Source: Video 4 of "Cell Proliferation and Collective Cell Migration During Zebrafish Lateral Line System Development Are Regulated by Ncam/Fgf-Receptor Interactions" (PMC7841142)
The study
The posterior lateral line of zebrafish arises from a primordium (PrimI), a group of cells that normally travels along the horizontal myoseptum towards the tail and deposits proneuromasts, cell clusters that become sensory organs. The authors use morpholino knockdowns to test what the two Ncam1 cell adhesion molecules, Ncam1a and Ncam1b, do in this process.

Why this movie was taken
It is the ncam1b knockdown in a set that also includes uninjected, control-morpholino and ncam1a-morpholino embryos. A living, anaesthetised Tg(ClaudinB::lynGFP) embryo, injected at the 1-cell stage with a morpholino against the ncam1b start codon (printed label: ncam1b-ATG-Mo), is embedded in agarose. The single greyscale panel shows the GFP reporter (membrane-targeted GFP), which makes the primordium visible; PrimI is labelled in the first frame. Imaging was on a Zeiss Axiovert 200M with 10× magnification, starting at 28 h post fertilization, one image every 15 min. The printed clock runs from 00:00 to 16:00, read as hours:minutes. Scale bar 100 µm. The arrow in the last frame is not explained in the caption.

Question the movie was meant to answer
How does the primordium behave over time in an embryo injected with the ncam1b morpholino, in its movement, size and any deposition of cell clusters?

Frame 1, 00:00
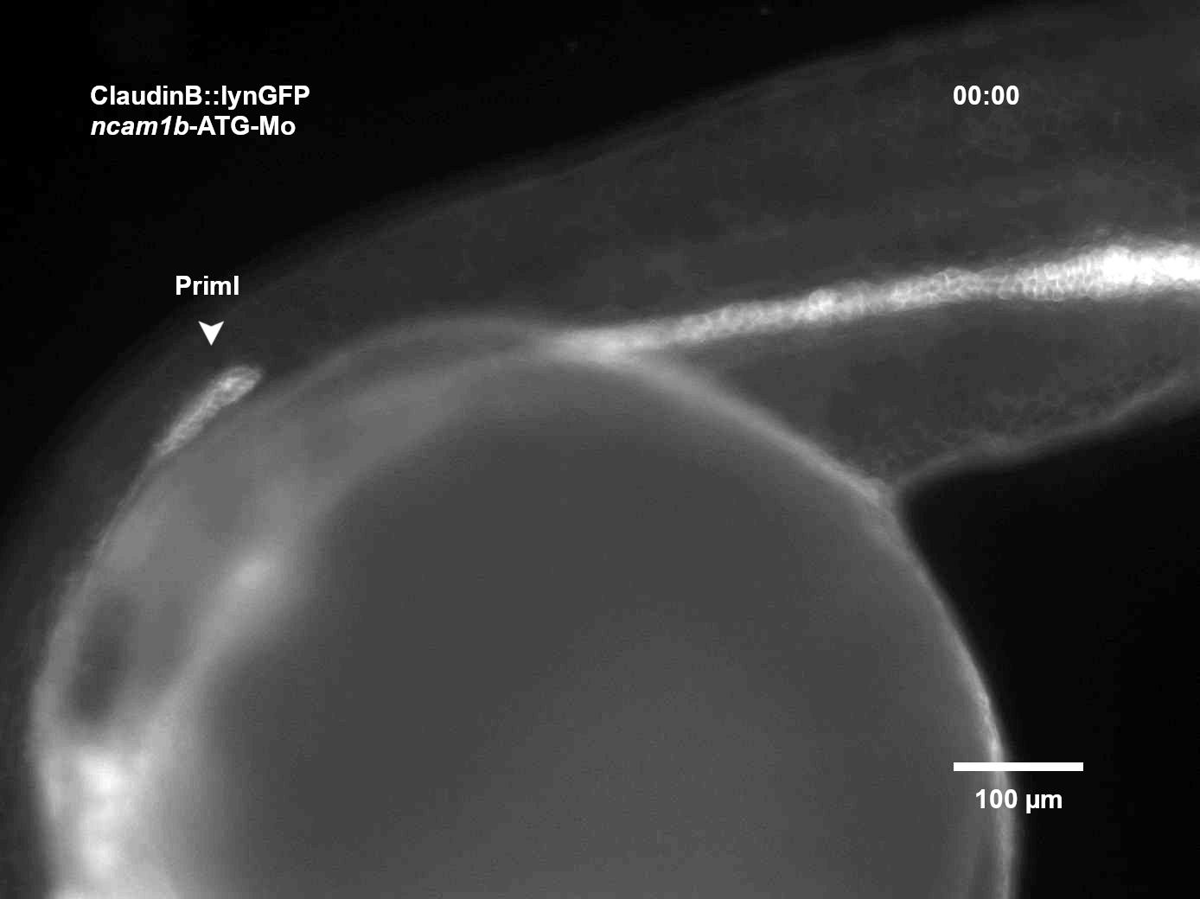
The posterior lateral line primordium, PrimI, is a cohesive group of cells that normally crawls tailward under the skin along the horizontal myoseptum. From other work, its cells follow a stripe of Cxcl12a: Cxcr4b drives the leading cells, while Cxcr7b at the rear removes the ligand and keeps the migration directional. Wnt signalling maintains the proliferative front, and FGF signalling organises trailing cells into epithelial rosettes that are deposited as proneuromasts. Cells must therefore hold together, move and divide, yet release clusters at the right time. Ncam1b, a surface adhesion molecule, could contribute to any of these steps, and the morpholino tests this by blocking its translation.

At 28 h post fertilization, lynGFP outlines PrimI as a narrow, compact strip roughly 100 µm long, still at the anterior yolk near the head, with its rounded end presumably leading toward the trunk. Uninjected primordia have usually travelled well into the trunk by this age, so this one looks small and late, although general morphant delay could contribute. No deposited cluster is evident behind it. The far brighter cobbled band above the yolk extension is most likely the pronephric duct, an epithelium that also expresses the reporter, and not a migrating primordium. One frame cannot show whether PrimI is moving.

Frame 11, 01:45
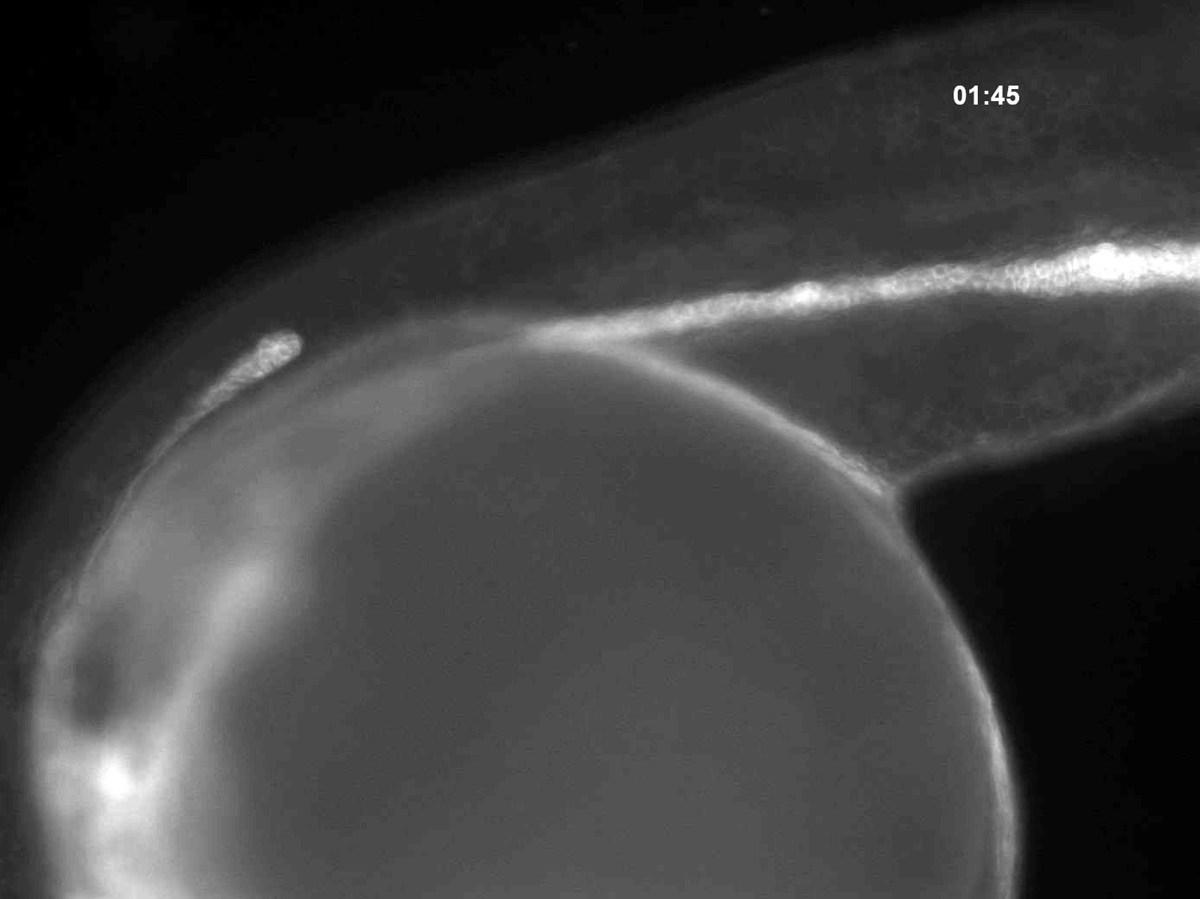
PrimI is migrating, but slowly: its rounded end has moved tailward by roughly 40 µm in 1 h 45 min, confirming it as the leading front. Guidance and motility are therefore not abolished. Most of the gain came in the first half hour and the front then only crept. The control-morpholino embryo of the same series covers about 110 µm in its first 1 h 45 min, so the movement looks impaired, though general delay can also slow it.

The cells stay together as one strip, so reduced Ncam1b has not broken up their cohesion. The front is now broader while the rear tapers into a thin trail toward the head. A faint trail was already there at 00:00, and the control-morpholino primordium has one too, so it is probably the usual stream of interneuromast cells that a primordium leaves behind (PMC7688310), perhaps with some stretched trailing cells at its near end. No proneuromast has separated.

The duct has shifted slightly headward against a nearly stationary yolk edge, possibly the headward collective migration known in pronephric epithelium, or embryo straightening.

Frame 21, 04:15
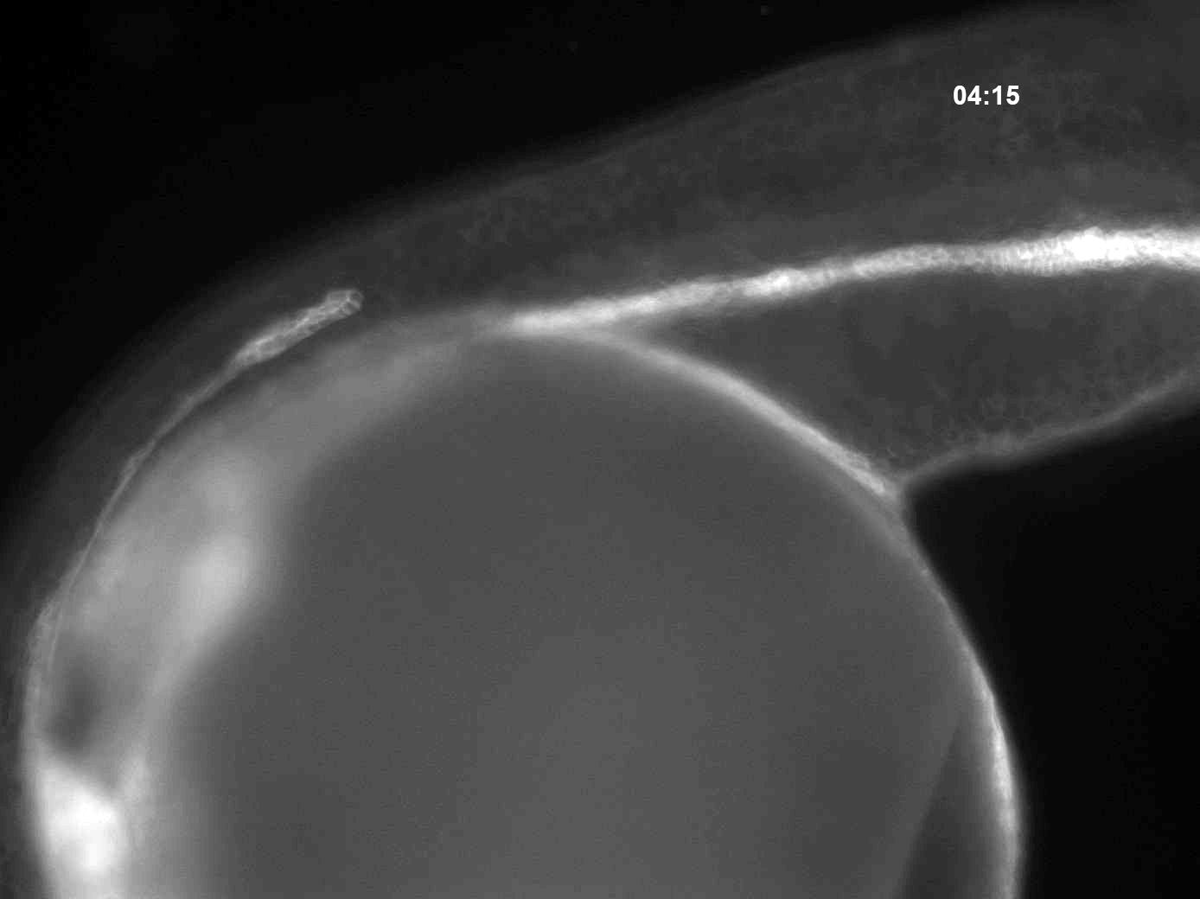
PrimI is still migrating, but in bursts. Its front hardly advanced until about 03:00, then gained most of its ground in the next 45 minutes before slowing again. The net advance is roughly 50 µm in 2.5 h, some of which may be a slight lift of the embryo, so it remains well below the usual wild-type pace.

During the burst the blunt front drew out into a point, then became blunter again. Leading cells probably extended protrusions and gained traction on the substrate before the followers caught up. The rear of the main cell mass advanced too, so the cluster travelled as well as becoming narrower and slightly longer. An intermittent stall could reflect weakened adhesion or traction without Ncam1b, or poor guidance; this movie cannot separate them.

A thin trail, probably stretched trailing cells, now extends further behind, but no proneuromast has separated. The duct epithelium keeps shifting headward, unevenly along its length, which slightly favours cell migration over embryo straightening.

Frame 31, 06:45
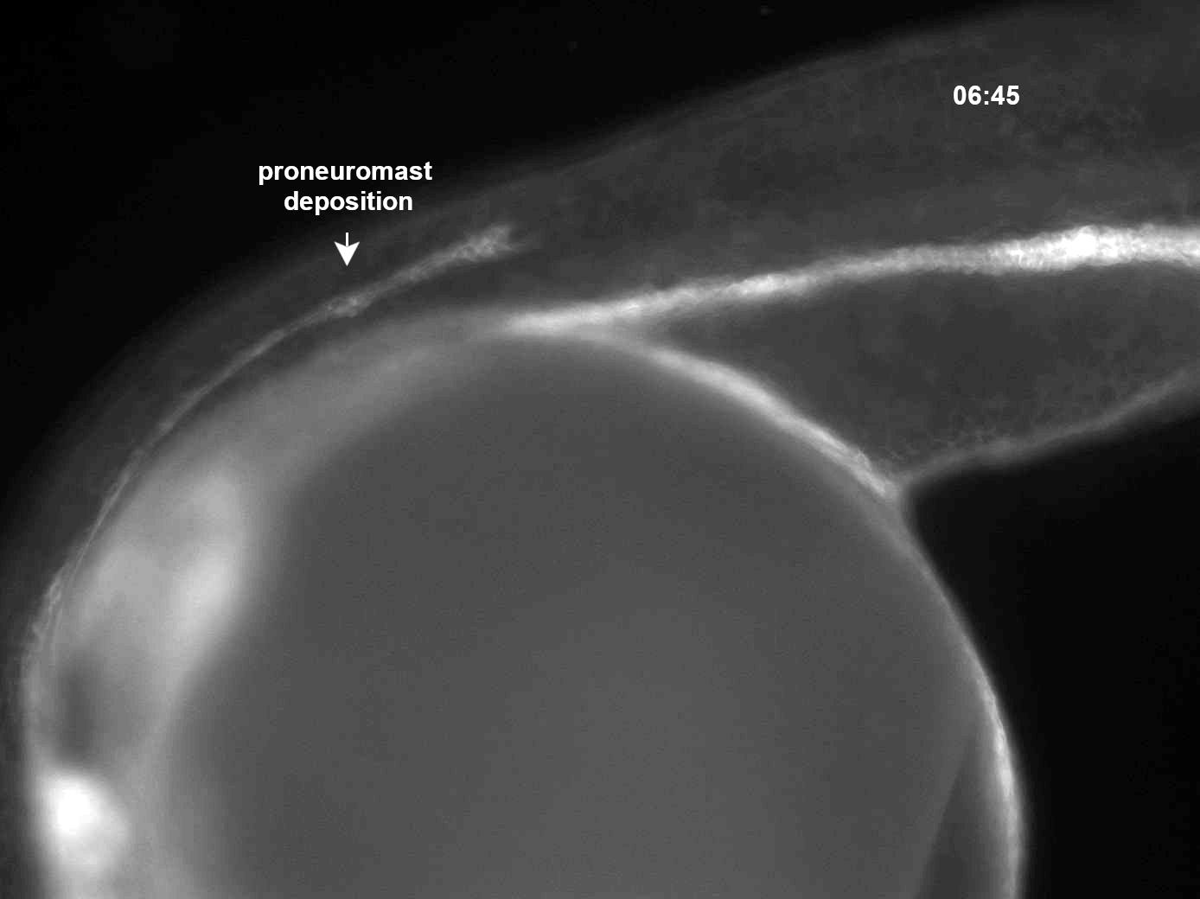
PrimI pauses, then accelerates and leaves cells behind, which the printed label identifies as its first proneuromast deposition. Until about 05:00 the front barely advanced and its cells rounded into a compact bulb. By 05:30 the front was drawing out again, and by 06:45 it had moved roughly 130 µm in total, mostly in the last 1 h 45 min. That phase approaches wild-type pace, so the motor and guidance machinery can work without full Ncam1b; the impairment looks more like delay and intermittent stalling.

As the leaders advanced, the mass stretched into a forked-looking front, a thin waist and a small rear knot. The knot stayed nearly still from 06:15 to 06:45 while the front moved on, which supports deposition. It is small, probably only a few cells, and still joined by a strand, perhaps of interneuromast cells. Whether FGF-dependent rosette assembly is complete cannot be resolved. The remaining migrating group looks thin, suggesting that it has few cells to spare.

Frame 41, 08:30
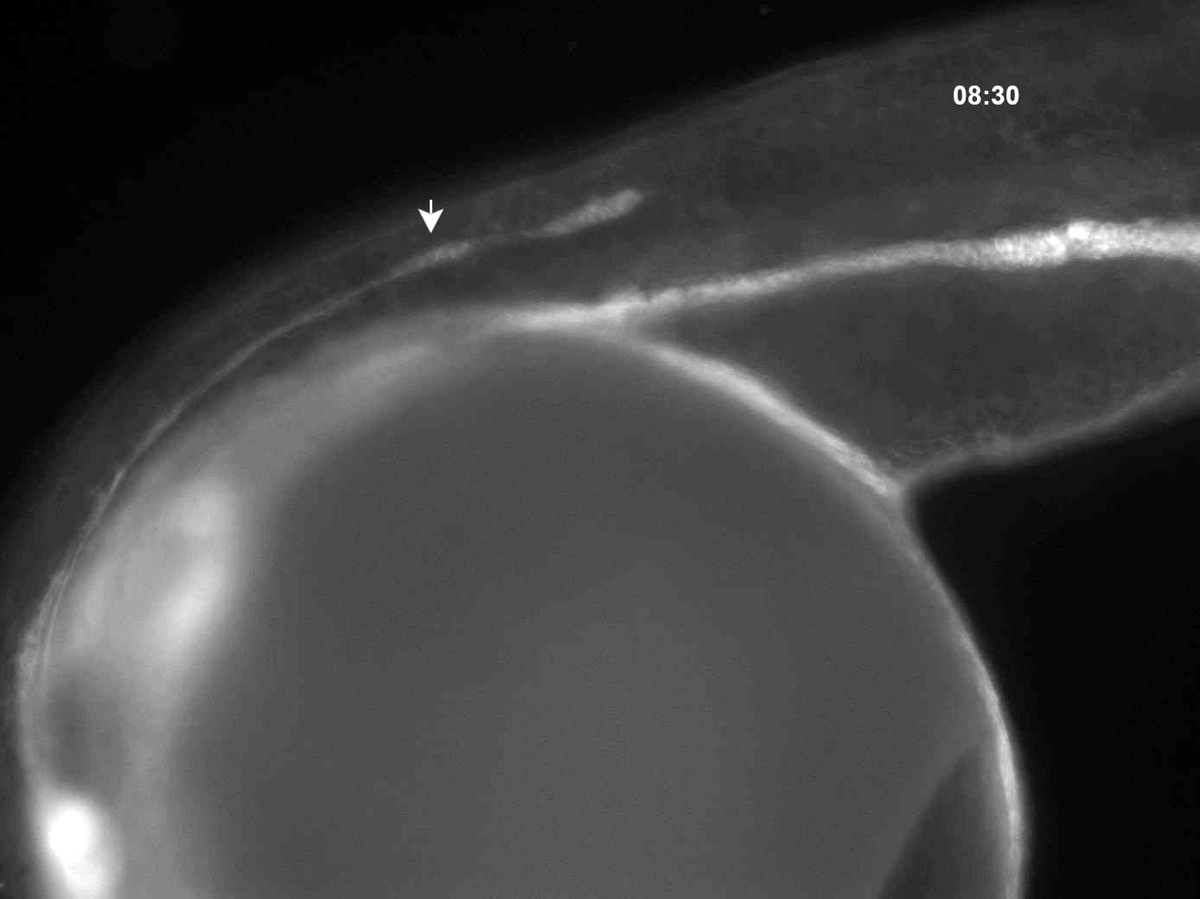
PrimI sprints again and then nearly stalls, while the cluster it left behind keeps creeping tailward. The front gained roughly 100 µm in total, nearly 70 µm of it by 07:15; that half-hour burst, about 135 µm/h, is faster than the usual wild-type pace, and the trunk beside it stayed still. The front then barely advanced after 07:45. As it slowed, the drawn-out leading cells gathered into a short, compact, blunt mass, probably because followers caught up once the leaders lost traction or direction.

The marked proneuromast has become a distinct small knot, joined to the leaders by a thin strand. It too advanced tailward, by about 70–80 µm against a stationary yolk, and later elongated. This does not by itself mean that deposition failed: in the control-morpholino embryo of this series, clusters also keep drifting tailward, by roughly 35–65 µm over two to four hours after being labelled as deposited, before they stop. The morphant cluster travels at least as far in less time. It may be towed through the strand or may still be motile and responding to guidance cues; these frames cannot distinguish the two. Reduced Ncam1b has not severed the link between the cells, and the split leaves a small migrating group.

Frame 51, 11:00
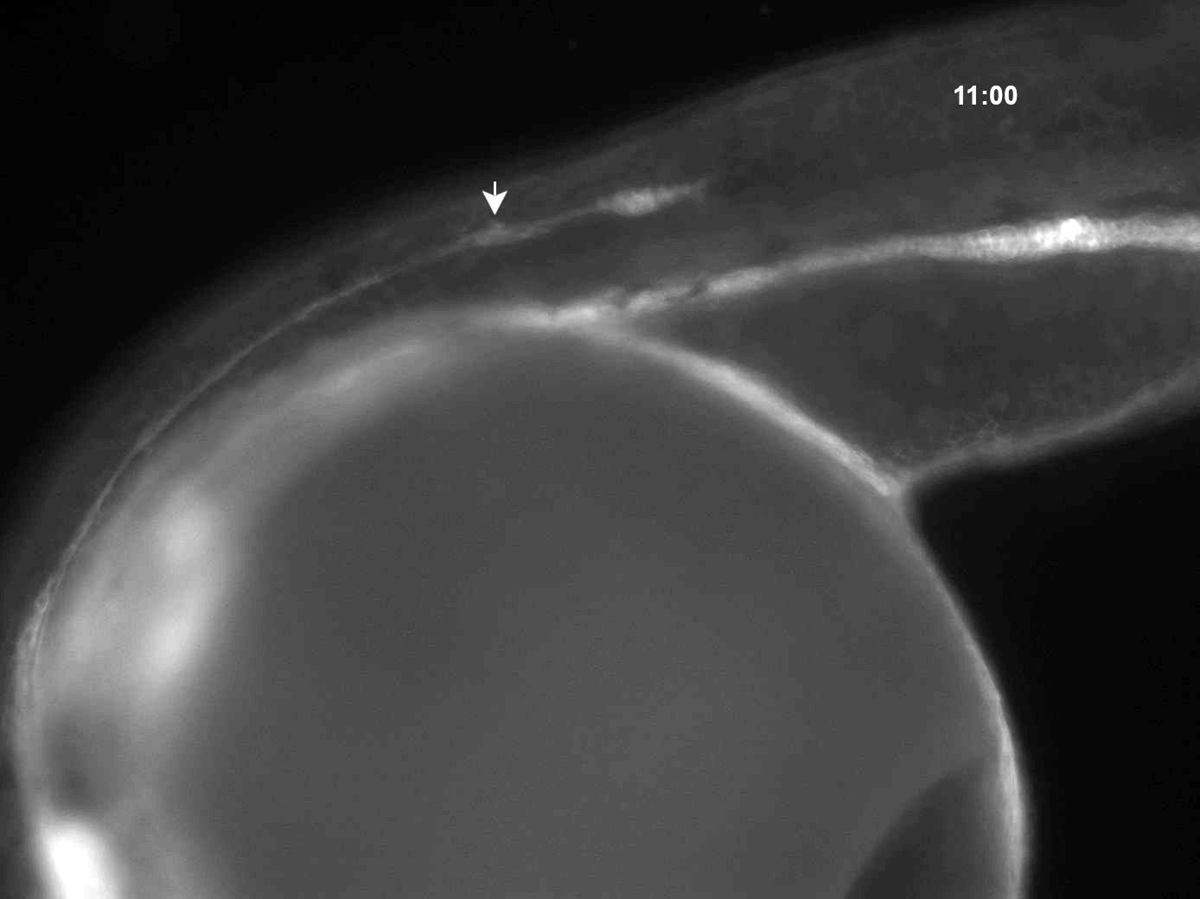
PrimI repeats its stall-and-sprint cycle, with a longer pause and less net gain. The front advanced slightly by 09:00, then made no progress until about 10:30, even slipping back a little. Meanwhile its cells gathered into a small bulb with a tapering tail, so followers probably caught up with leaders that had lost effective traction or direction. By 11:00 the bulb had lengthened and sent out a fine point tailward, presumably protruding leaders restarting migration. The total gain is only roughly 45 µm in 2.5 h. Pausing and rounding up are not unique to the knockdown: the control-morpholino primordium slows to about 23 µm/h for a similar time and becomes compact, just after it leaves its second cluster. Here the stop is more complete and recurs.

The marked cluster advanced by about 40 µm, partly while the front stood still, which weakens simple towing and favours some motility of its own, although a tightening strand could also draw it forward. It was compact around 09:00, then became smaller and fainter; its cells may be spreading into the strand, or dying, or leaving focus. It has not matured into a settled, rounded proneuromast, whereas the control's second cluster rounds up within about two hours. No second one has appeared.

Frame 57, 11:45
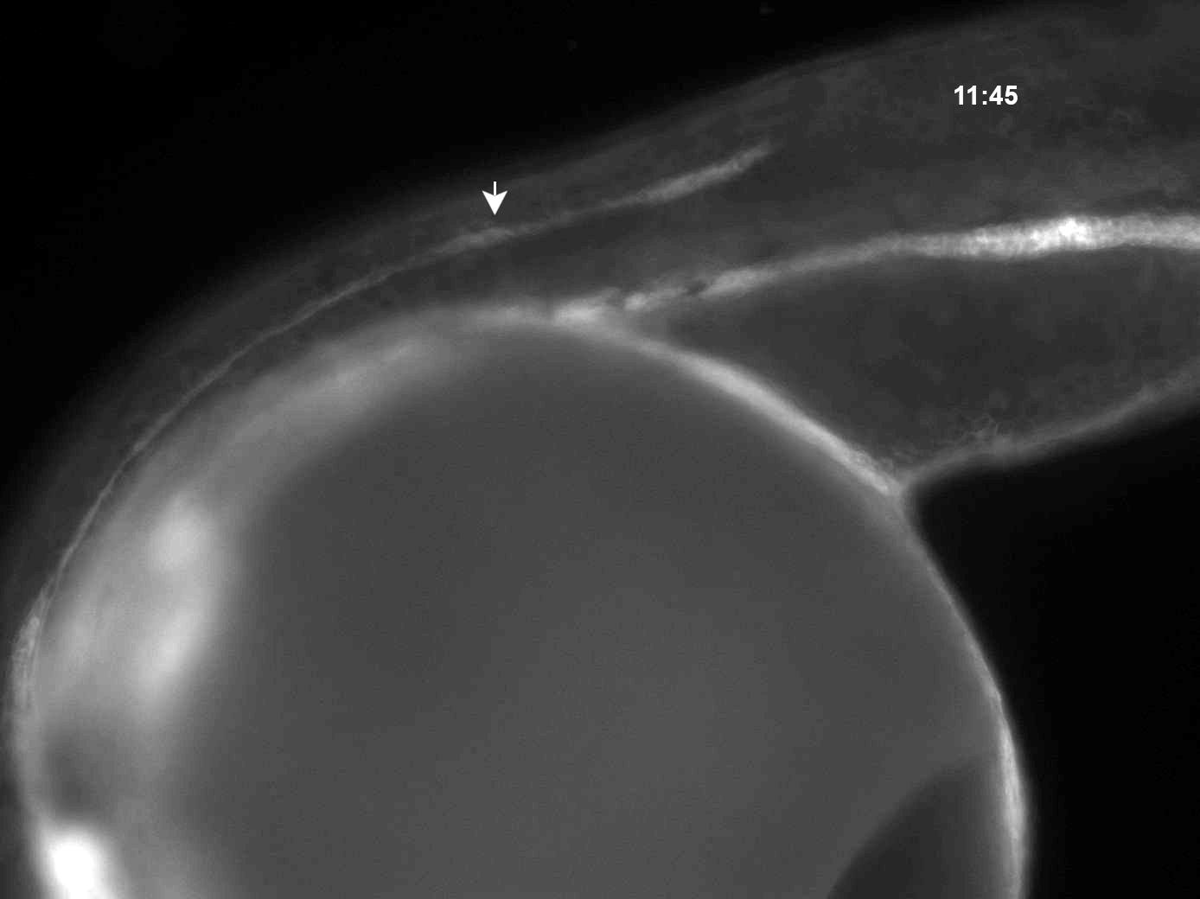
PrimI's leaders sprint again while the marked cluster stays where it is. The front advanced by about 50 µm in 45 minutes, at a steady pace within the usual wild-type range. Over the same time the compact bulb drew out into a thin, pointed ribbon whose rear moved less than its tip. The leaders have probably regained traction and pulled ahead faster than their followers could catch up, as in the earlier sprints.

The marked cluster made no clear advance even as the leaders pulled away and the strand between them lengthened. This further weakens simple towing; the strand probably stretches, or draws cells from the migrating group, without carrying strong tension.

The authors' label at 11:15 asks whether the cluster is fragmenting. It is faint and drawn out along the strand, so its cells may be dispersing or dying instead of forming a proneuromast, but no separate pieces or break are visible. With reduced Ncam1b the group can still move, but the cluster shows no sign of settling into a compact proneuromast.

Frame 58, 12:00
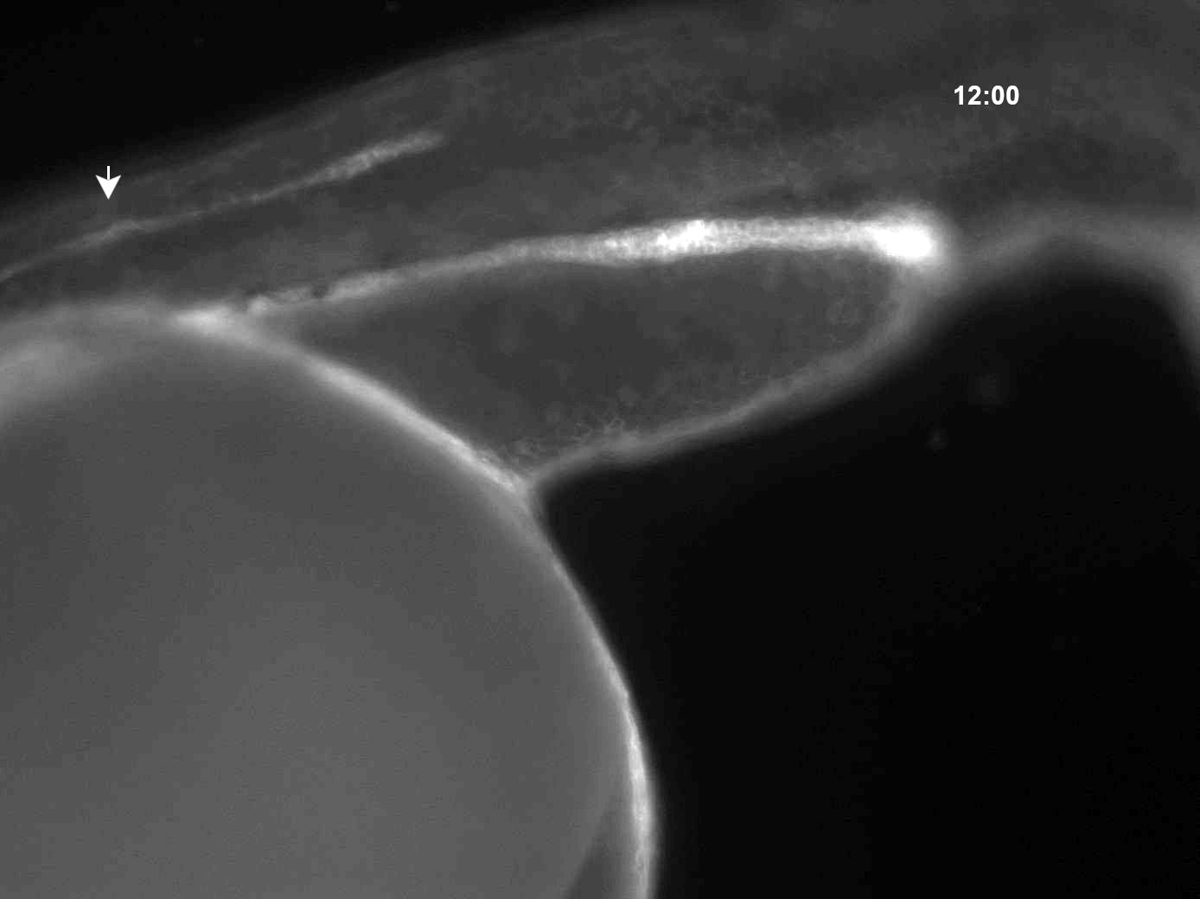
PrimI continues the sprint that began before 11:45, and speeds up. The view has been re-centred tailward, so the large apparent shift of yolk, duct and embryo is not tissue movement. Measured against the yolk, the front has gained roughly 35–40 µm in 15 minutes, about twice the wild-type sibling's average, if the printed interval holds across the re-centring. The denser part of the ribbon stays drawn out at much the same length, so followers seem to be nearly keeping up with the pointed leaders for now, and traction and guidance are working.

The marked cluster barely moves, remaining faint and drawn out as the strand ahead of it lengthens. The connection holds, and there is still no clear fragmentation.

The new view shows the bright end of the pronephric duct, probably at the cloaca, and PrimI is still well short of it. At about 40 h post fertilization, wild-type primordia are usually far into the tail, so this burst has not made up the delay.

